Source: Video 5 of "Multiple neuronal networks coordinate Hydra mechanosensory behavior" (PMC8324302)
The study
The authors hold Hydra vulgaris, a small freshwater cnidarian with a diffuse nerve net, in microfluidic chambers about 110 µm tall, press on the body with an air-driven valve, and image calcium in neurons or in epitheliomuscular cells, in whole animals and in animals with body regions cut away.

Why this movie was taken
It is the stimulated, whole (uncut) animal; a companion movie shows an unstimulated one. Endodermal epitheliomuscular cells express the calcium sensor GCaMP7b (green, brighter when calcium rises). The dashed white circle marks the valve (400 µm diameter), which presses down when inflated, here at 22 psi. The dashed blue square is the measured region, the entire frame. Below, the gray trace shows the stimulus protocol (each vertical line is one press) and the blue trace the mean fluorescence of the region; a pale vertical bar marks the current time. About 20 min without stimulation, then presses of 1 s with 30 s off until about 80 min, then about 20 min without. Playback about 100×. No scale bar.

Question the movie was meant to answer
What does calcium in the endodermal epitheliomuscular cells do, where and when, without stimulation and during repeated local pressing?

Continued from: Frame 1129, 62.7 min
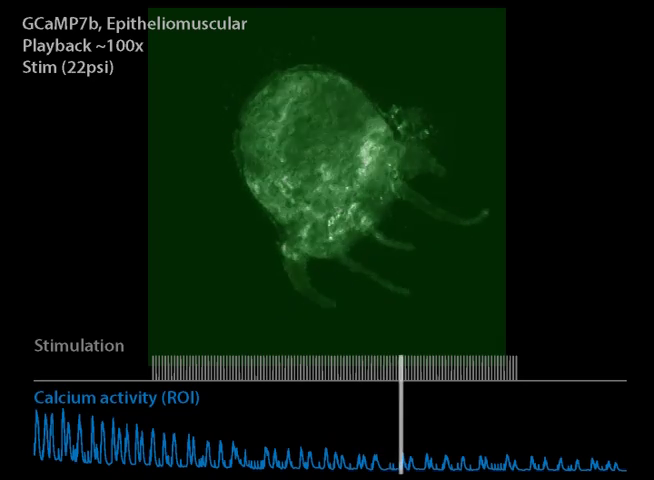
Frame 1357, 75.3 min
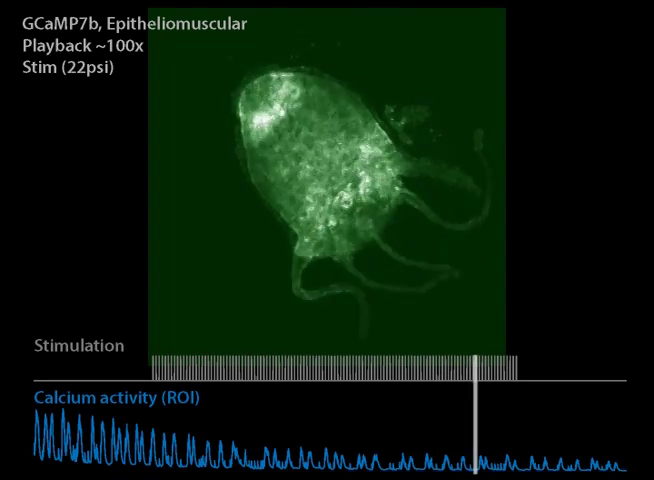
The endodermal muscle fires body-wide at 63.6, 66.4, 67.1, 69.7, 72.6 and 75.3 min, so apart from one close pair the bursts come about every three minutes, while roughly 25 presses fall due. Coupling to the stimulus remains far from one-for-one. This rhythm is slower than before pressing, but drift over time could explain it as well as inhibition by the presses.

The close pair repeats an earlier pattern: at 66.4 min the foot dominates, and at 67.1 min the oral column is recruited more strongly and several tentacles shorten. The 69.7 min burst fills the whole column, and a band around the mouth outlasts it. At 73.2 min a similar band is active while the foot is dim, two minutes before the next burst, so oral activity need not spread. At 75.3 min foot and oral column fire together while the column looks narrow near the foot and the tentacles stay long, as circular contraction before strong longitudinal recruitment might produce.

A weak rise at 68.0 min, close to a press mark, brightens the oral column and draws in several tentacles without becoming a burst. At 69.0 min several tentacles are again short and thick although the column is dim, supporting individual control. The knob's specks again ignore the bursts.

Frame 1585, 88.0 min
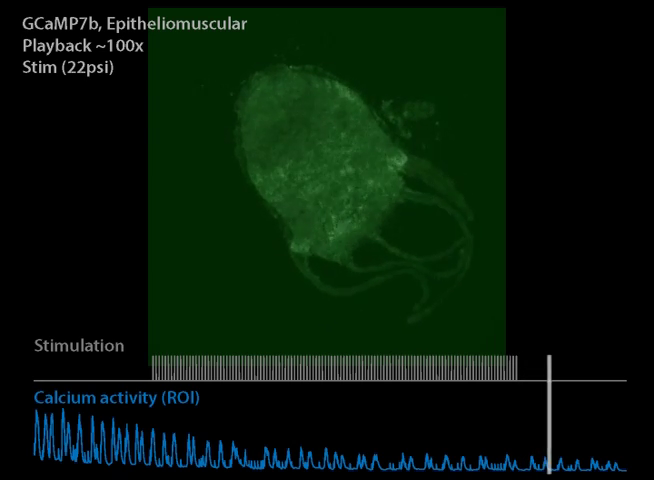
The endodermal muscle keeps firing irregularly as pressing ends, with neither an immediate halt nor an obvious rebound. After the 75.3 min burst it fires again at 76.2 min, and at 77.3 min the weighting has shifted: the foot is dim, while the oral column, tentacle bases and two tentacles are intense and several tentacles shorten. A similar oral rise follows at 78.9 min. Later members of such a series thus favour the head, under partly separate control from the foot. Vigorous whole-body bursts come at 80.0 and 81.3 min, the first with a bright foot band and sharply shortened tentacles.

About 12 presses fall due before the protocol stops at about 81.6 min. Whole-sheet bursts then follow without pressing at 84.2 and 86.5 min, about 2.2 to 3 min apart, with only patches around the mouth and tentacle bases between them. Neither the bursts nor the local activity therefore require pressing. The rhythm does not recover its early pace when presses stop, so drift or fatigue becomes more plausible than direct inhibition, although a lasting aftereffect remains possible.

The tentacle beside the former knob stays short and thick through 83.8 min despite dim endoderm, then lengthens, again suggesting independent ectodermal contraction.

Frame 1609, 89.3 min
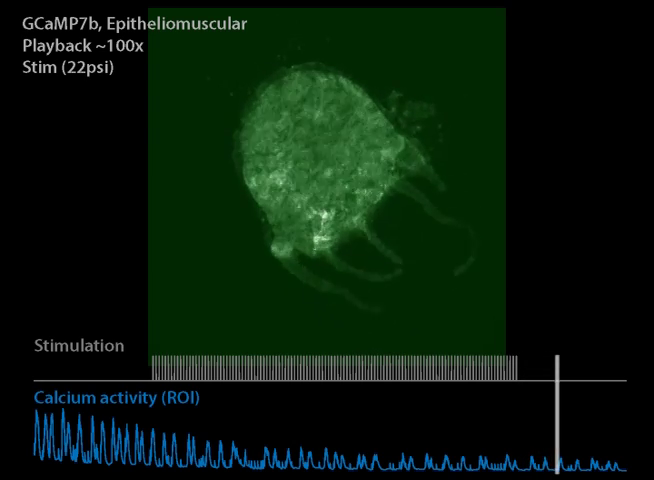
The endodermal muscle can still fire as a complete sheet about seven and a half minutes after the last press, so this burst needs no recent pressing. The frames appear rescaled over time, because bursts stay bright here while the drawn trace peaks shrink severalfold; burst brightness therefore cannot separate fatigue from bleaching. Complete recruitment with tentacle shortening does show that the muscle still responds.

Recruitment is staged. At 88.4 min one tentacle shortens and lights up alone while the column is quiet. By 88.7 min the column and tentacle bases have risen moderately and most tentacles have shortened; a foot patch follows at 88.9 min and the whole sheet peaks at 89.1 min. The separate foot patch, with no front crossing the column, again favours distributed nerve-net drive. That tentacle could be the trigger or simply the first region recruited. Tentacle endoderm lacks nerve cells in other work (PMC10942621), so its activity is probably driven from ectodermal neurons or coupled epithelium.

By 89.3 min the foot patch has gone and the tentacles are lengthening, but a patch near the mouth now glows strongly, supporting separate oral control. The column remains rounded as calcium falls.

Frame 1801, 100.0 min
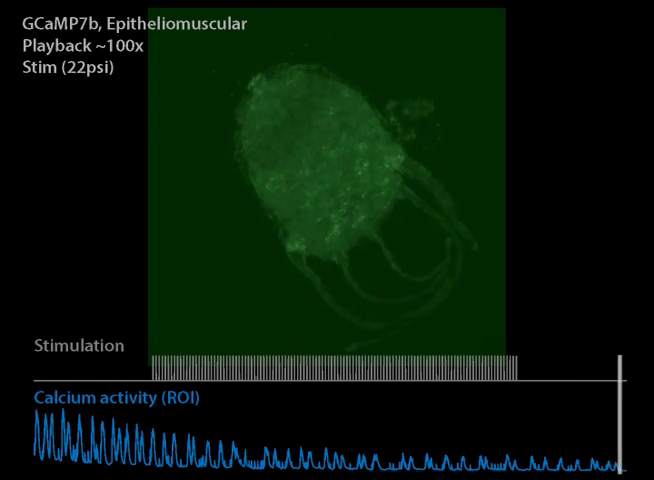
The endodermal muscle ends as it began, alternating between local and body-wide firing without presses. At 91.1 min it is quiet and the tentacles are long. A full burst at 91.8 min lights the foot, oral column and tentacle bases and shortens several tentacles. By 92.9 min a continuous band around the head fires while most of the column stays dim. At 94.4 and 95.1 min the sheet rises twice, moderately, with a foot band running crosswise to the axis, as circular muscle would, and the tentacles long. Stronger rises at 97.1 and 98.4 min favour the oral column and tentacle bases over the foot, with several tentacles shorter. This variable weighting again fits distributed neural drive.

By 100.0 min calcium is low and the tentacles are long, so the muscle still relaxes fully. Pressing neither paced the bursts one-for-one nor was needed for them, although small rises during pressing did tend to follow the presses. The unstimulated companion animal slows even more, from a burst about every 1.3 min to one about every 3 min, and its trace also falls. Drift and bleaching can therefore account for much of the slowing and decline here.

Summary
The endodermal epitheliomuscular cells of this Hydra act as a circular muscle sheet that alternates between local activity and body-wide bursts. Before pressing (0 to about 20 min), GCaMP7b rose through column and head about every 1.5 min on average, at irregular intervals, and cleared within tens of seconds. The flank indented and tentacles often shortened, so unlabelled ectodermal longitudinal muscle probably contracted too. Between bursts, patches around the mouth and tentacle bases stayed active without necessarily igniting the sheet.

During about 118 presses (20 to about 81.6 min), roughly 32 bursts came about 1.9 min apart on average, with a longest gap of more than four minutes (58 to 62.4 min). Bursts continued about every 2 min after pressing, with full recruitment at 89.1 min and quiet, long tentacles at 100.0 min. Foot and oral column often fired together around a weaker middle, as at 33.8 min. Some bursts began at the foot (9.8, 31.6 min), others at the oral end (33.6 min), and no wavefront was resolved crossing the column. Nerve-net drive, with help from gap junctions, is the likely explanation. The trace peaks and baseline fell throughout, as they did without pressing in the companion movie, probably partly from bleaching.

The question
The movie answers much of this. Without stimulation, endodermal muscle calcium is clearly spontaneous: persistent local activity, mainly around the head, plus irregular bursts throughout column and head (17.3 min; after pressing, 89.1 min). During pressing the full bursts keep their own timing: there are far fewer bursts than presses, and their onsets show no significant clustering after a press. Smaller rises behave differently. Of 25 small peaks during pressing, 23 came within about 15 s after a press mark, and brightness fluctuated at the press period of about 31 s; the unstimulated companion showed neither. These small rises spread through the column and were largest at and just oral to the valve. Some came with tentacle shortening (37.3, 68.0 min). Presses therefore probably evoke weak, wide responses that seldom become bursts, although compression may add to the signal and samples 13 s apart blur the timing. Slowing by presses is not supported: the companion slowed from about 1.3 to about 3 min between bursts without any. One animal of each kind is compared.

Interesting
1. Foot and oral column often fire as separate strong zones (33.8, 39.2, 52.1 min), either can lead, and in several paired discharges the first favours the foot and the second the head or oral column (26.2 then 26.9 min; 66.4 then 67.1 min). This could mean separate neural inputs to one muscle sheet; other work finds pacemaker-like neurons in the lower column (PMC3882753). Separate zones: fairly sure; the neural cause: a guess. Fast imaging of neurons and muscle together, with gap-junction block or nerve-free animals, would test it.

2. Single tentacles shorten or thicken while their endoderm is dim; one stayed short and thick from about 4 to 84 min, then lengthened. This suggests individually controlled ectodermal contraction. Others light up alone (88.4 min) although tentacle endoderm lacks nerve cells in other work (PMC10942621), so ectodermal neurons or coupled epithelium probably drive it. Moderately sure, since the ectoderm is unlabelled. Dual-layer calcium imaging would test it.

3. One tentacle, long at the start, was stubby by 8 min and a round knob by 35 min. Its base brightened from about 41.6 min, and it broke into specks that ignored later bursts and faded by 100.0 min. It probably died and lost coupling. Because it regressed before pressing began, confinement or earlier injury is likelier than the presses to have started it. The sequence is fairly sure; the cause is a guess. Viability staining and unpressed controls would test it.

